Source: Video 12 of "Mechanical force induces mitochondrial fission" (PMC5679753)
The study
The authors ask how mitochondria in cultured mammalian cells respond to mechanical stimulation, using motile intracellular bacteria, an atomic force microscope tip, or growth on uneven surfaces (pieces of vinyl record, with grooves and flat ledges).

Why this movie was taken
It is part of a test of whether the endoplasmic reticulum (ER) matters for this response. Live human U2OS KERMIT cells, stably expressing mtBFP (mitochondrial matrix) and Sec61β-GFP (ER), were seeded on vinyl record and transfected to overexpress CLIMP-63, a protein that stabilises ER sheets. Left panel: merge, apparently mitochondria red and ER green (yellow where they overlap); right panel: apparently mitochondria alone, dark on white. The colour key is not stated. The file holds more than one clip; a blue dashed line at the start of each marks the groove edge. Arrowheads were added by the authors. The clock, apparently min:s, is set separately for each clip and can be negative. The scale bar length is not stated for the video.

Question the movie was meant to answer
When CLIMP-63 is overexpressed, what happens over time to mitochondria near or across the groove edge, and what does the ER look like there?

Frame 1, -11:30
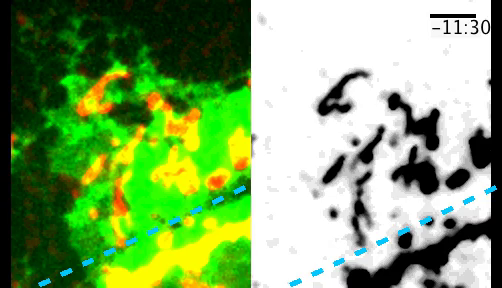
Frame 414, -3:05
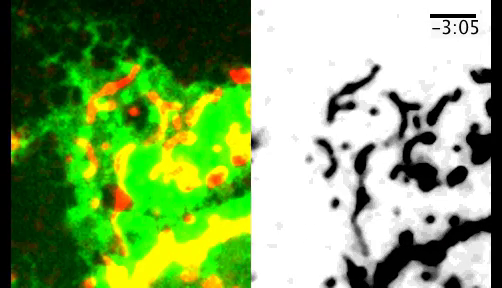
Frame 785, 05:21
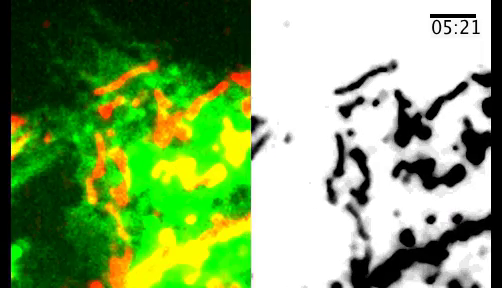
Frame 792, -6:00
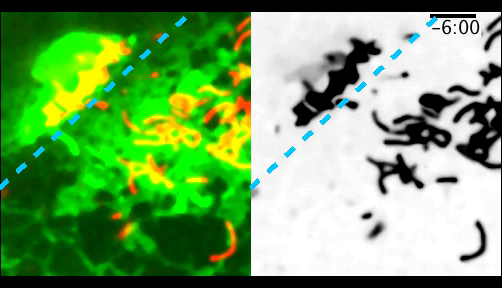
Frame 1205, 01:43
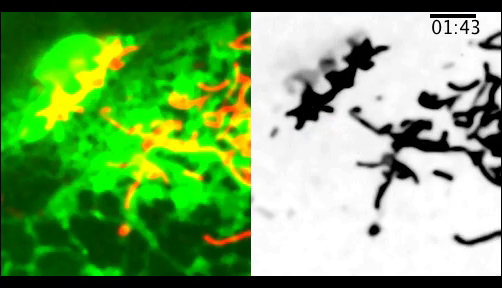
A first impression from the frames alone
A mitochondrial swelling sits in a persistent ER-poor pocket where constriction does not end in a lasting cut. In the merge, most mitochondria here overlap strong Sec61β signal. From about -6:09 to 4:41, however, the swollen bead lies in a small angular pocket with little ER signal, and ER fills the cytoplasm around it. The two swellings at this place merge by about 2:33, while the thinner thread lower down separates. Tubular ER is known to mark and squeeze division sites. One guess is that the constriction relaxes here because the ER does not touch it, which would be a natural within-cell test of what the CLIMP-63 experiment asks. Alternatively, the mitochondrion may swell first and displace the ER, or a vacuole may occupy the pocket.

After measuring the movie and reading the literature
A mitochondrion separates inside an ER gap
One mitochondrion crosses a lasting hole in the ER signal and its matrix ends up separated inside that hole, while two constrictions that recovered were in strong ER signal, so this one example gives no support to the idea that missing ER lets a constriction relax.

The guess was that a mitochondrion survives constriction where ER is missing. The deciding tests (outer-membrane label, z-stacks, unsaturated ER, many events) cannot be run on this file, so what follows rests on one mitochondrion.

The pocket in the ER is real. An angular patch of weak Sec61beta signal is visible from the first frame and stays to the end. It grows from about 120 to 540 px and then shrinks, with green 71-80 inside against 183-205 around it for most of the clip. It is ER-poor, not proven empty: signal outside the cell is lower still. Other such holes occur in the clip, one holding a small mitochondrion for a time.

The behaviour was misread. After correcting the panel offset to 240 px, the bead is as wide as the arm above it, 13 px; it looks swollen only beside the 5 px thread below, and its late enlargement contains two parallel strands. Two constrictions recover in strong ER: a matrix break lasting about 70 s (ER 246) and a neck (ER 253). Two weaker ones inside the pocket recover too. The single lasting separation begins at frame 709. It persists in 13 of 13 remaining images, about 96 s, with ER of 67-81 at the middle of the gap, the pocket's level. This holds for offsets from 238 to 242 px; at a stricter threshold 3 of 13 images count as joined, and at a looser one single images give high ER. The first reader placed the separation in the thread lower down; it lies at the lower part of the pocket. The example therefore gives no support to the guess, but one event cannot establish the reverse.

Swelling that displaces the ER is unlikely: the pocket comes first and shrinks as mitochondrial area peaks. A vacuole cannot be tested. The gap may be fission, strands sliding apart, or a matrix-poor link; its lower tip touches the ER-bearing rim.

In 2 of 3 other movies opened, marked fissions occur at ER-poor places. The authors' 6 marked events in this movie lie in mostly intermediate or dim ER and settle nothing. The paper already reports ER-free fission, calls an ER role not strictly necessary, and counts failed constrictions; its vinyl figure and response images show no ER level at such sites. It does not mention this pocket. Searches found no matching case. What remains is one possible, unarrowed further instance, modest and expected.

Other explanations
1. ER absence lets the constriction relax (first reader): about 0.05. For: 2 weak in-pocket constrictions recover. Against: 2 ER-rich ones also recover, one after a full matrix break; the 1 lasting separation is in the pocket; the paper's ER-free fissions.
2. Mitochondrion swells and displaces ER: about 0.05. For: both areas rise in frames 73-400. Against: the pocket precedes the bead, extends beside it, and shrinks (538 to 310 px) while mitochondrial area peaks (266 to 337 px). Lag correlation is broad (0.50 at zero, 0.61 with mitochondria trailing by 6 images) and is no causal test.
3. A vacuole or other unlabelled organelle fills the pocket: about 0.25 (compatible with the best explanation). For: sharp edges, persistence. Against: angular changing outline; the mitochondrion overlaps it in projection. No label to test it.
4. The final gap is overlapping strands sliding apart, a thin matrix-poor link, or a focus change, not fission: about 0.4 (also compatible). For: parallel strands at 661-679; the mitochondrion moves between 703 and 709; 3 of 13 images joined at the strict threshold; the paper itself shows matrix-free connected mitochondria (Fig. 5G legend). Against: separated at half-maximum in 13 of 13 images, with both tips sharp.
5. ER at the rim cuts the mitochondrion: about 0.15. For: lower tip ER up to 154. Against: midpoint ER 67-81 in 13 of 13.

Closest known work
Nearest: PMC5679753, the source (opened): already reports fission without ER in ATL1-K80A and cyto-ATL2 cells. Differs: for CLIMP-63 it describes cuts in sheet areas. What is left as new is one unarrowed matrix separation in an ER-poor gap of a CLIMP-63 cell, beside two ER-rich recoveries on the same mitochondrion.
PMC9725753 (opened): ER contact sites and ABHD16A promote Drp1 recruitment, fission and fusion in U-2 OS cells; the passages read do not deal with ER-poor gaps or applied force.
PMC6314542 (opened): ER sheets have dynamic nanoholes, about 102 nm with CLIMP-63 overexpression; likely much smaller than this confocally visible pocket (video scale not stated).
PMC9068774 (abstract only): CLIMP-63 loss gives hyperfused mitochondria and fewer ER contacts; the opposite manipulation.
PMC13627768 (abstract only): mitochondrial beading with a continuous contour.
Friedman 2011 is known here only as cited by the source.

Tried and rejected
First overlay with a 250 px offset: wrong, replaced by 240 px. The ridge minimum at row 224 (frames 379-703) is the thin lower thread. 'Separations' at 679 and 703 (ER 252-253) are single-image threshold breaks in that thread, joined at 685-697. Lag correlation too broad to order cause and effect. Minimum ER in the video 13 inset was 0 in all images and uninformative; I relied on the overlay. I overlaid ER on the 6 author-marked events of this movie: by eye ER there is mostly intermediate or dim and is not clearly absent, with arrows and outlines in the way, so I did not score them as ER-rich or ER-poor; they neither support nor refute a link. Frames 1-72 are a frozen title image; from 79 every sixth frame is new.

